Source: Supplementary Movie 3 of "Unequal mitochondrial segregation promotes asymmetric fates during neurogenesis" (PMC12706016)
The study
The authors film dividing neural progenitors in the chick embryonic spinal neuroepithelium, measure how much mitochondrial volume each sister cell receives, and track what the sisters become.

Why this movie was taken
It combines mitochondrial measurement and long-term tracking for one pair of sisters, A (cyan) and B (magenta). Neural tubes were electroporated at embryonic day 2 and imaged en face about 24 hours later in culture. Cre inserted at the Tis21 locus switches on mito-GFP in Tis21-expressing progenitors. Left: 3D reconstruction of each sister's mitochondria just after division; scale bar 5 µm. Rmito is the smaller mitochondrial volume divided by the larger. Right: apical cell outlines labelled with ZO1-miRFP670 (white), with coloured dots on the tracked cells and a clock in hours, 0 to 32 h. Methods give 15 min intervals for long-term tracking. Mitochondria were not imaged during this tracking. A cytoplasmic marker used for cell contours is not shown. Fate is judged from each cell's behaviour at the apical surface.

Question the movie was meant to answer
How are mitochondria shared between these two sisters, and what does each cell do at the apical surface afterwards?

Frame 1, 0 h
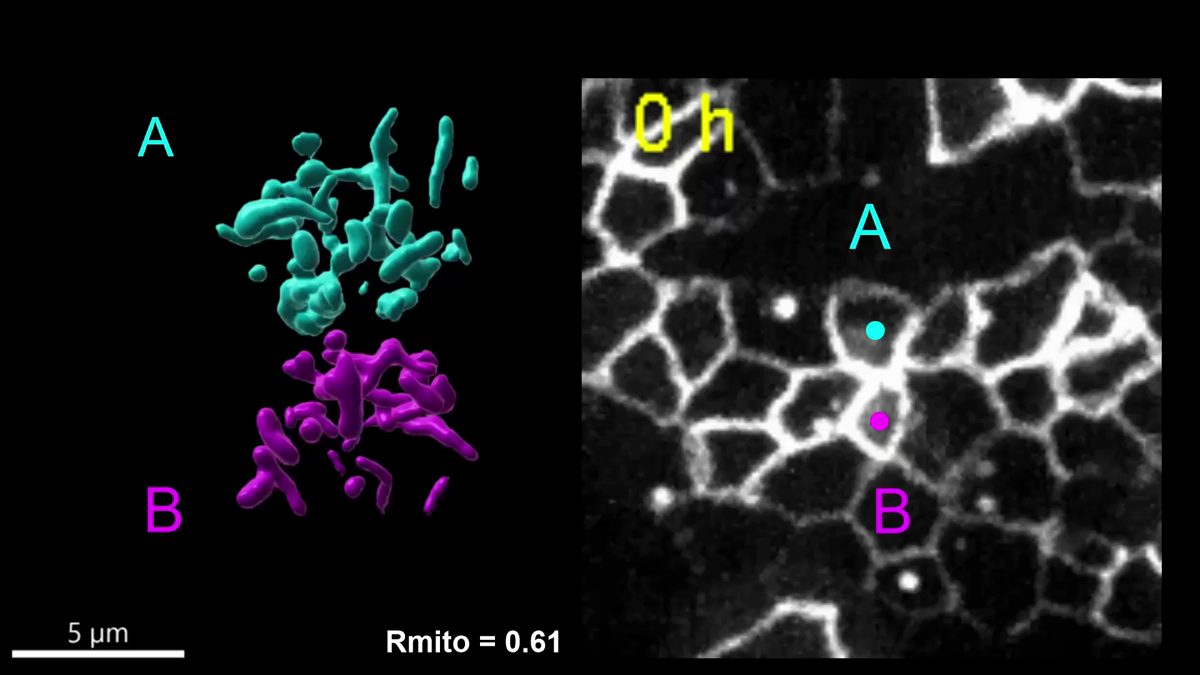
The chick spinal neuroepithelium is a pseudostratified sheet in which each progenitor spans the tissue and keeps a small apical face at the lumen, joined to its neighbours by tight junctions that ZO1 outlines here. Nuclei travel along this axis and divide at the apical surface, so both daughters start there. In this tissue, a daughter that remains a progenitor normally keeps its apical face and later enlarges and rounds it to divide again, whereas a future neuron shrinks that face and withdraws. Tis21 expression begins as progenitors switch toward neurogenic divisions (PMC12852696), and its Cre allele switches on mito-GFP; a labelled mother is therefore likely, but not certain, to produce a neuron. The test is whether the mitochondria a sister inherits relate to which course she takes.

The mother has just divided, and each sister holds a separate set of short tubules and fragments. Their sharing is unequal: Rmito of 0.61 means one sister received about 60% of the other's mitochondrial volume. A's set looks the larger, though a projected view cannot by itself prove it. Both sisters are still integrated apically, meeting at a short, intensely ZO1-rich contact, probably the junction newly built during cytokinesis. A's apical face is already about twice as large as B's, but unequal area this early does not establish fate.

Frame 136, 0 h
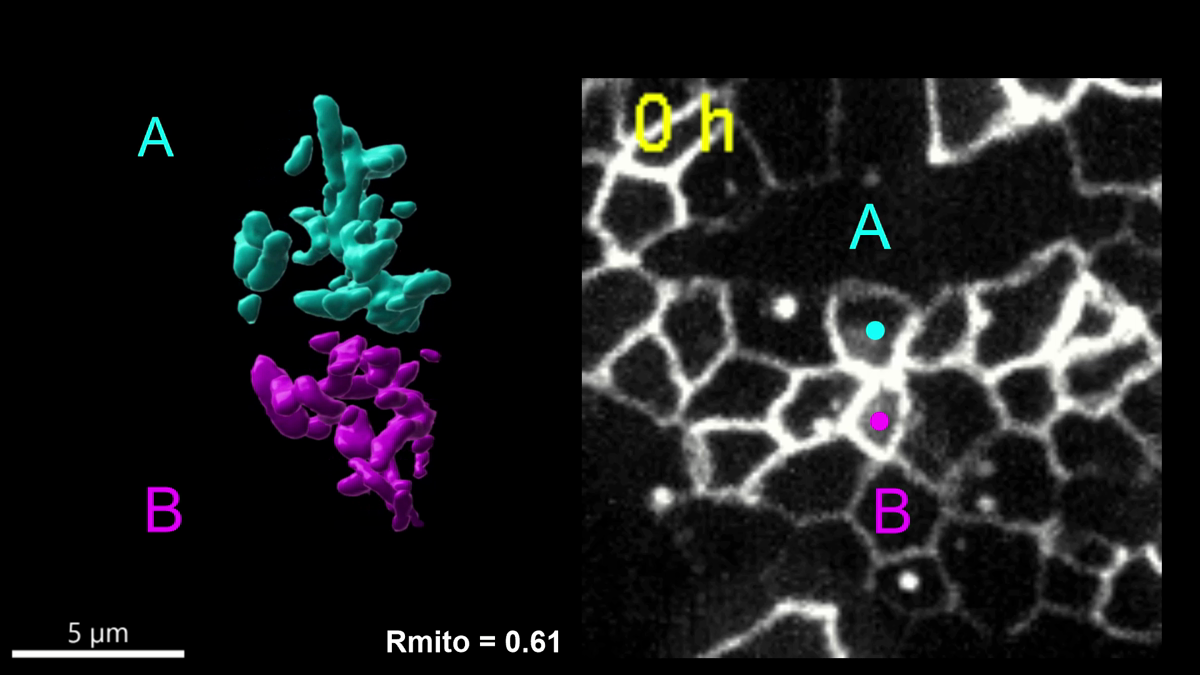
No biological time has passed: the clock stays at 0 h, the ZO1 outlines are unchanged, and the mitochondria only seem to rearrange because the reconstruction is being rotated. Seen from all sides, no mitochondrion bridges the two sisters' sets, which fits two distinct inheritances behind the 0.61 ratio. The gap is narrow, though, at most about 0.4 µm in projection and nearly closed from some angles, and the sets were assigned with the help of a cell-contour marker. The reconstruction therefore shows how the volumes were divided between cells, rather than independently proving that partitioning is complete.

A's set presents the larger silhouette from every angle, consistent with A having received the larger share, although silhouettes are a poor guide to volume and the movie does not label which volume is which.

A also carries a compact mass on the side facing B, close to the division plane, whereas B's mitochondria are mostly tubules and smaller pieces. That mass is probably several mitochondria packed too closely to resolve rather than one giant organelle. How the imbalance arose cannot be seen here; chance clustering at division or a directed bias could each produce it.

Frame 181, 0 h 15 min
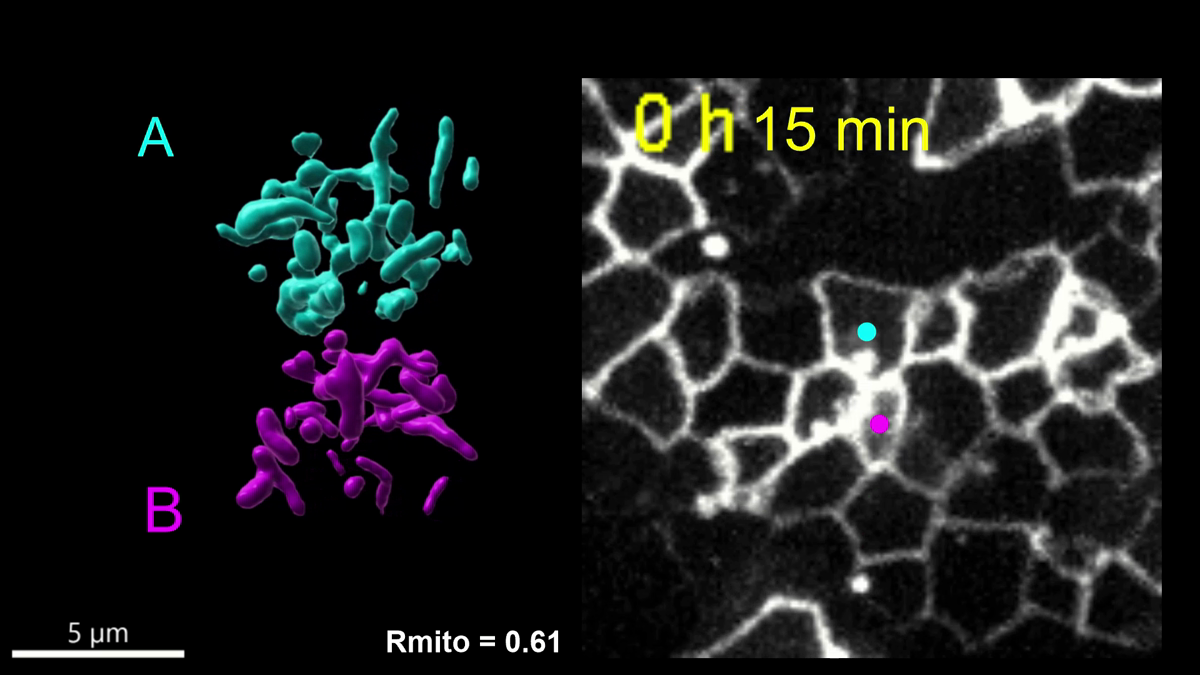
The sisters are settling into the epithelium after division, with A expanding at the lumen while B stays small. In this first 15 min step, A's apical face goes from rounded to wider and straight-sided. This probably reflects the loss of mitotic cortical tension, which lets neighbours pull the face into a polygon through shared junctions. B remains narrow and hemmed in, so the initial difference in apical area has grown. ZO1 stays concentrated, now in uneven clumps, around the sister contact, consistent with a new junction still being remodelled, although a small focus change could also alter its brightness. Neither cell has left the surface, and it is too early to call B's small face a neuronal withdrawal.

The mitochondria were not followed over this step; only the viewing angle changed. From this side, A's compact mass resolves into a knobbly cluster of rounded lobes, supporting the earlier guess of tightly packed mitochondria.

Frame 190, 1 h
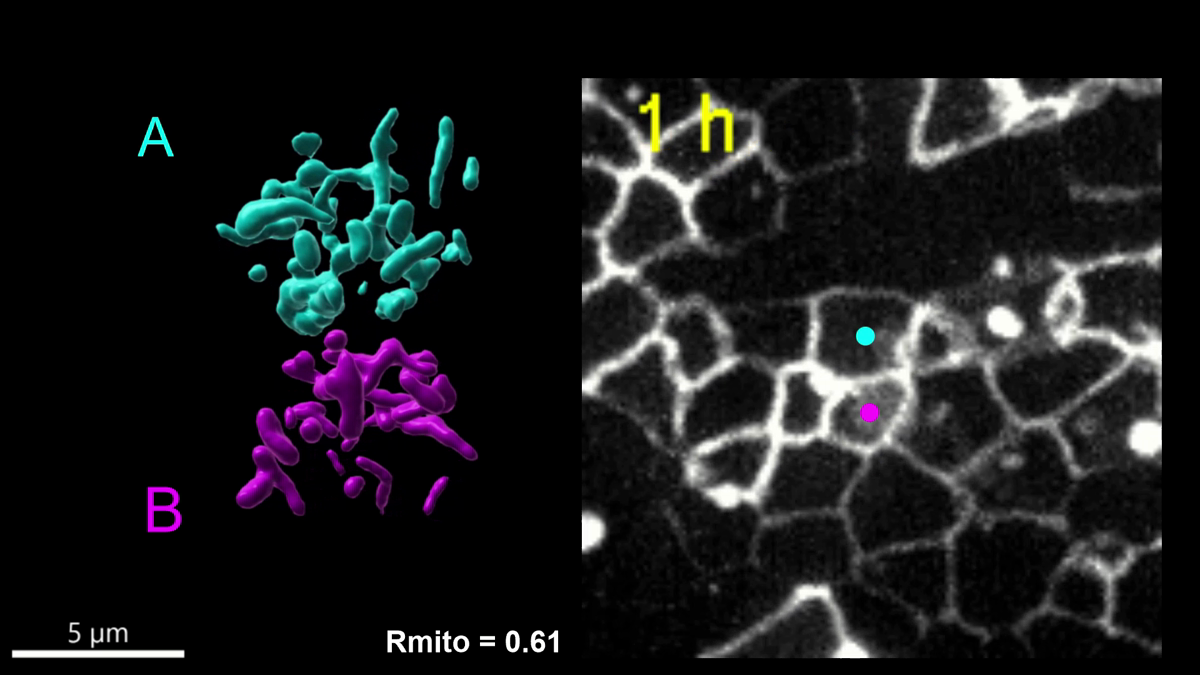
B is now opening its own apical face, only later than A. It widens from a narrow slot into a broad polygon, mostly by 45 min, then holds that size to 1 h, while A stays large and roughly four-sided. The area gap has therefore narrowed, so B's small face at 15 min looks like delayed post-mitotic re-expansion rather than early withdrawal. B probably relaxed as its cortex left mitosis and neighbours yielded room; the cell flanking it on the side away from the tissue's larger faces becomes narrower over the same period.

The clumped ZO1 between the sisters gives way to a longer, more continuous border, as expected if their new junction is maturing, with one bright accumulation left near its end. B's interior also carries a diffuse haze of signal, perhaps ZO1 not yet at junctions, though out-of-focus membrane could contribute. Both sisters remain integrated at the lumen, so nothing here yet separates their fates.

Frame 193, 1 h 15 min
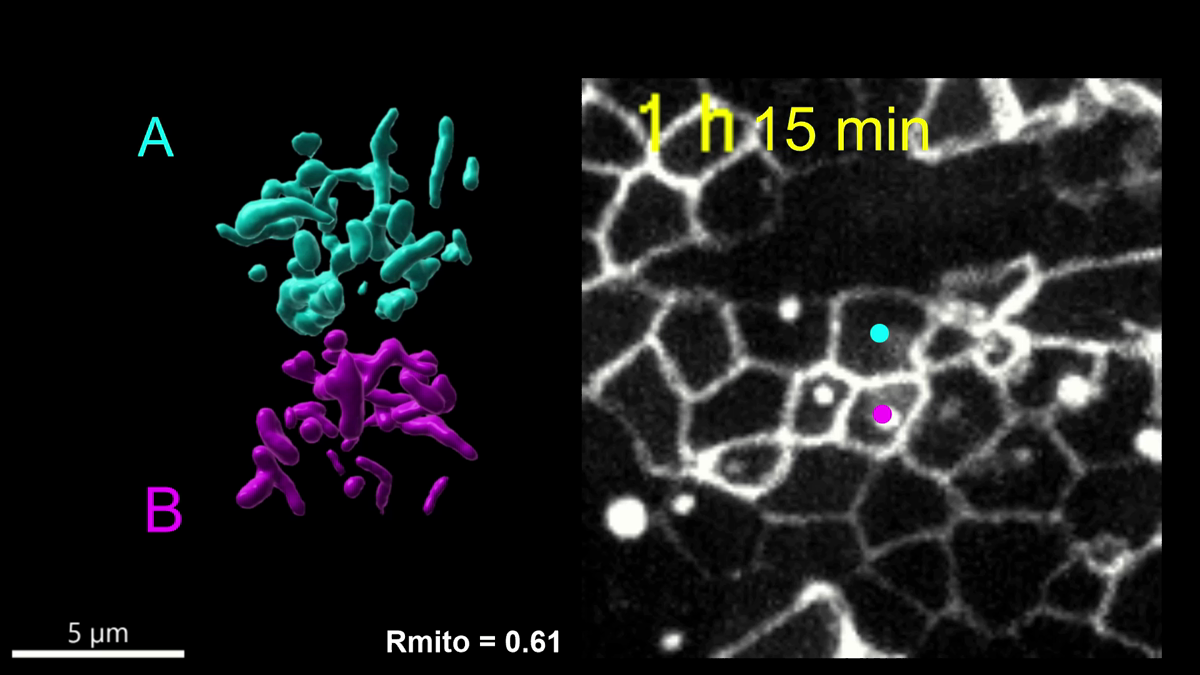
The sisters are consolidating their apical junctions rather than changing course. B's outline goes from rounded to more angular, with straighter sides and sharper corners and no obvious change in area, as expected when tension along its tight junctions comes into balance with that of its neighbours. A stays the larger, roughly four-sided cell. The bright accumulation at the end of the sister contact has gone, leaving a fairly even band. This could be a maturing junction, but a compact spot moving away would look the same.

A bright spot now sits within B's outline. The small cell flanking it also contains one, as it did in several frames since birth, although its position changes each time. These spots could be internalised ZO1 or aggregates, but similar ones lie elsewhere in the field, so surface debris is equally possible. That flanking cell is slightly wider again, so its earlier narrowing was not a steady withdrawal. Small-faced cells beside A rearrange much more than the sisters do, showing that apical shape is also set by local neighbour movements. Fate remains open.

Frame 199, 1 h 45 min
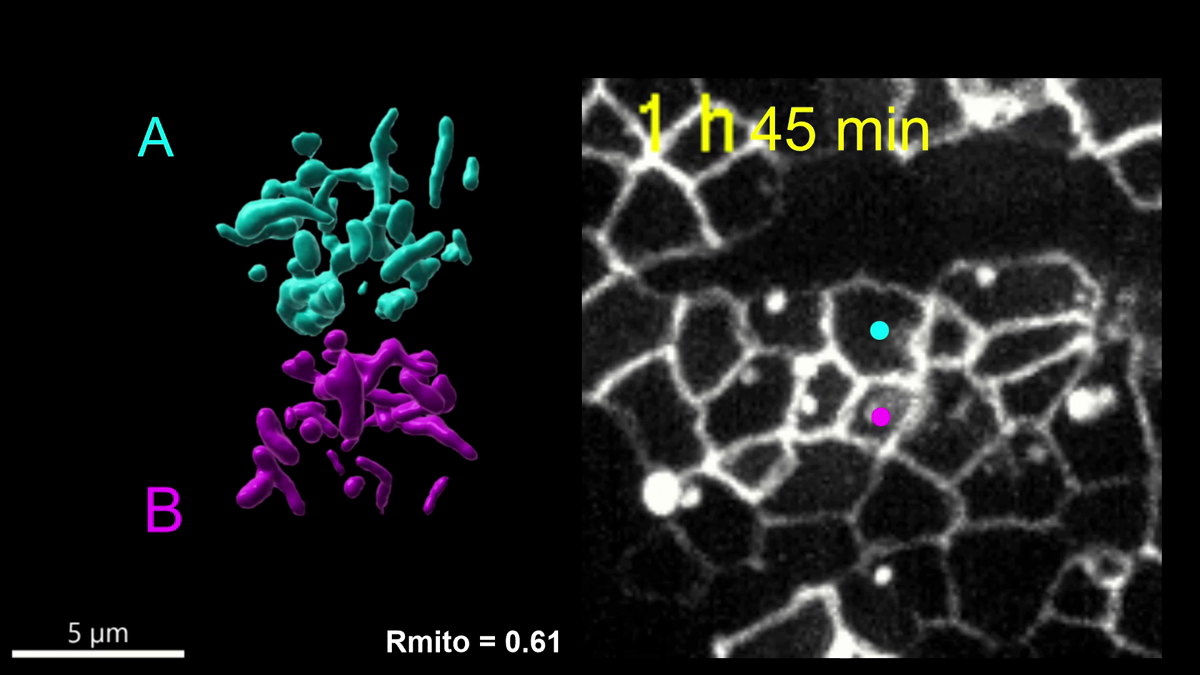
A and B both stay integrated at the lumen, and A's apical face keeps adjusting its shape as the tissue around it moves. A goes from roughly four-sided to a broader, more rounded polygon, with its base angled against the small cell flanking B, so the straight stretch shared with B looks shorter. This probably reflects neighbours sliding and junction tensions rebalancing. B stays small, at most slightly narrower, but its border away from that flanking cell is thick and blurred, so I would not call this constriction. The diffuse haze inside B persists.

The bright spot in B can no longer be seen clear of its tracking dot, and another appeared over A at 1 h 30 min and vanished by 1 h 45 min. A visit this brief favours drifting luminal debris over internalised ZO1. In the flanking cell a spot is present at every step but shifts position, and two are visible by 1 h 45 min, so material belonging to that cell is not excluded.

Beside A, crumpled, overlapping outlines open into distinct broad and elongated cells within 30 min. Local unfolding of the surface, perhaps with a focus change, is likelier than so many cells remodelling at once. Neither sister shows a fate-specific behaviour yet.

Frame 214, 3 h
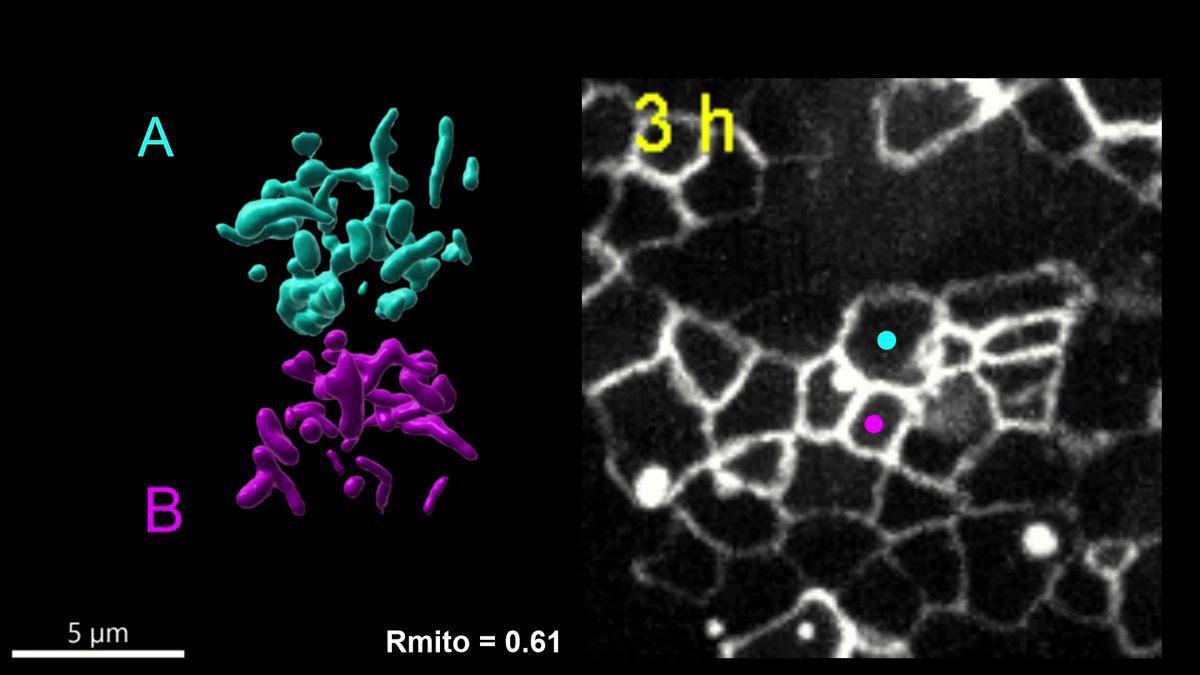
B stays a small, stable member of the epithelium beside its larger sister, and neither cell is leaving the lumen or preparing to divide. B's apical face narrows around 2 h 15 min, reopens into a near-square by 2 h 30 min, then rounds slightly. That is fluctuation rather than steady constriction, probably as junction tension shifts between B and its neighbours. A keeps its broad face, going from squarish to rounder by 3 h, but without the enlargement expected before mitosis.

B's interior clears abruptly between 1 h 45 min and 2 h, losing about half its diffuse signal, while its border sharpens into an intense ZO1 ring. Until then the haze had filled B and largely stopped at its outline, so it was probably B's own, perhaps ZO1 not yet at junctions, and its loss would fit junction assembly. Yet a similar haze then appears across the border, covering only part of the neighbour at first. An out-of-focus body sliding from beneath B to beneath that cell could explain both changes.

The small cell flanking B narrows and recovers too, while faces beside A become slimmer, so local crowding still reshapes the surface. Small apical area alone does not yet mark B as a neuron.

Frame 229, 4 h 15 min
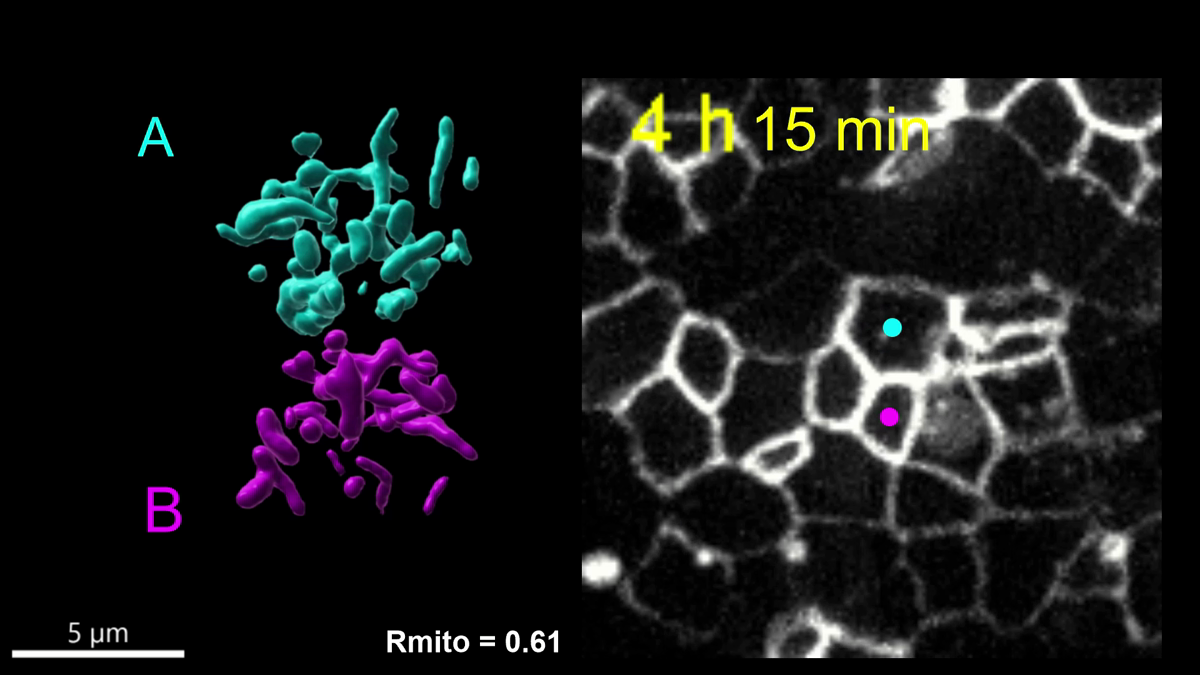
A and B are still interphase neighbours anchored at the lumen, adjusting their shapes without committing to division or exit. A's apical face dips by about a quarter at 3 h 45 min, then recovers into a broad, straight-sided polygon, at most slightly larger than at 3 h and the opposite of mitotic rounding. B goes from near-square to a taller face tapering away from A, with little net loss of area, so junction tension is probably reshaping it rather than closing it. The bright accumulation where A, B and the small flanking cell meet disappears by 3 h 30 min, leaving clean borders. B's interior stays clear while the haze now stays with its neighbour, so whatever produces that haze is no longer in or under B.

A nearby unmarked cell provides a useful contrast: its triangular face shrinks to a narrow, ZO1-rich ring over the hour. This could be a future neuron constricting its apical end, but it has not left the surface and its fate is unknown. B shows no comparable constriction yet.

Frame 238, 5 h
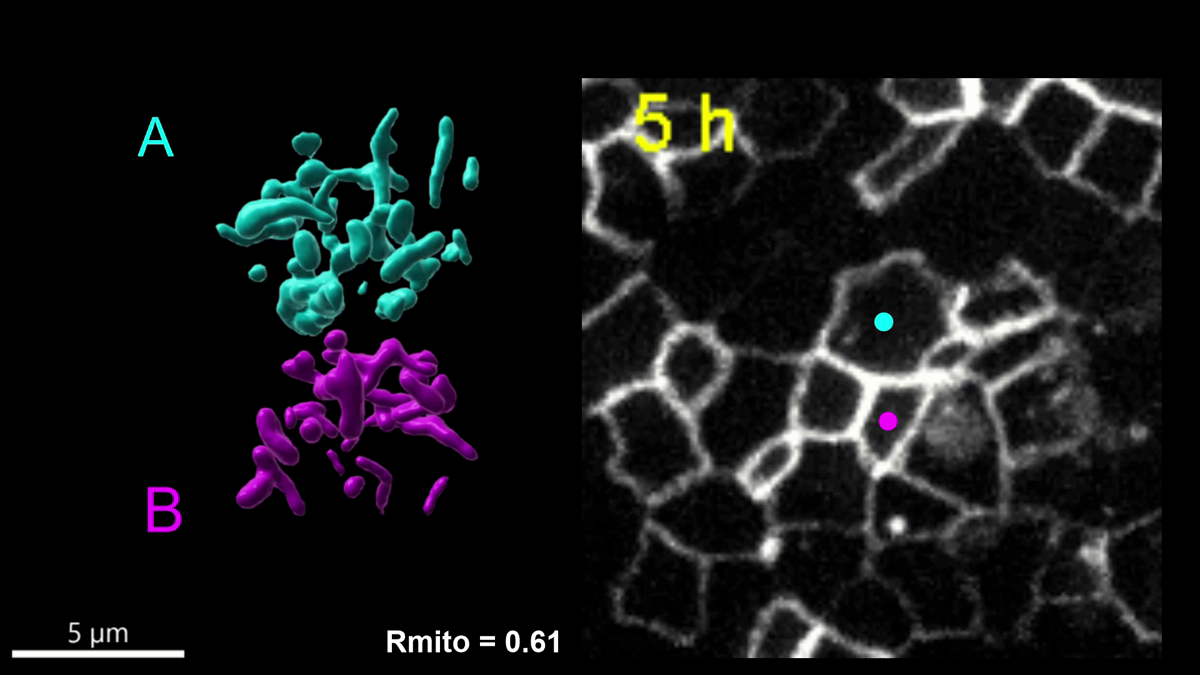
A is widening its hold on the lumen while B keeps a small, stable one, so the difference in apical area between the sisters grows again. A's apical face expands mostly by 4 h 45 min, its border opposite B doming into the large, faintly outlined neighbour, and the gain persists at 5 h. That border briefly appears broad and hazy before sharpening, so tilting of the surface may exaggerate the growth. A stays angular, and 5 h is early for another division, since cycles in this tissue usually last well over 10 h. This is probably interphase expansion against a yielding neighbour rather than mitotic rounding.

B becomes more wedge-shaped, broad at A and tapering away, without clear loss of area. The small cell flanking B dips in size, then opens into a near-square, another reversible fluctuation. The unmarked cell that constricted earlier remains a small ZO1-rich ring, so its constriction has paused without exit. Neither sister's fate is settled.

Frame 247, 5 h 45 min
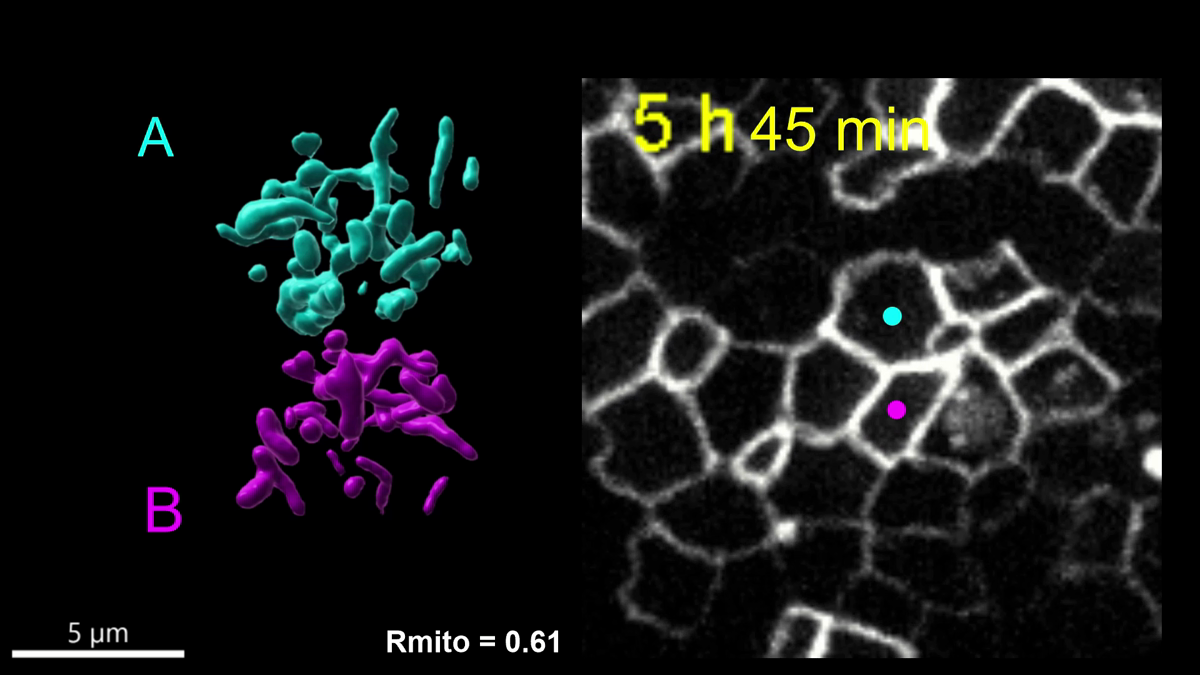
B widens its hold on the lumen while A gives a little back, so the area gap from the last note narrows rather than marking a step toward different fates. By 5 h 15 min, B's wedge has broadened into a fuller polygon, and by 5 h 45 min it is a slanted, four-sided face, clearly larger than at 5 h and the opposite of steady constriction. A becomes slightly more compact, its border opposite B smoothing and pulling in, so its earlier expansion was at least partly a reversible fluctuation.

The cell flanking B also enlarges, and A's base now comes to a point between it and B. Junction tension is probably being redistributed among these neighbours, with surface tilt perhaps contributing. A tiny cell beside the A–B contact resolves into a small ring, while the unmarked constricted cell still holds its ZO1-rich ring without exiting. Neither sister rounds for mitosis or withdraws, so fate remains open.

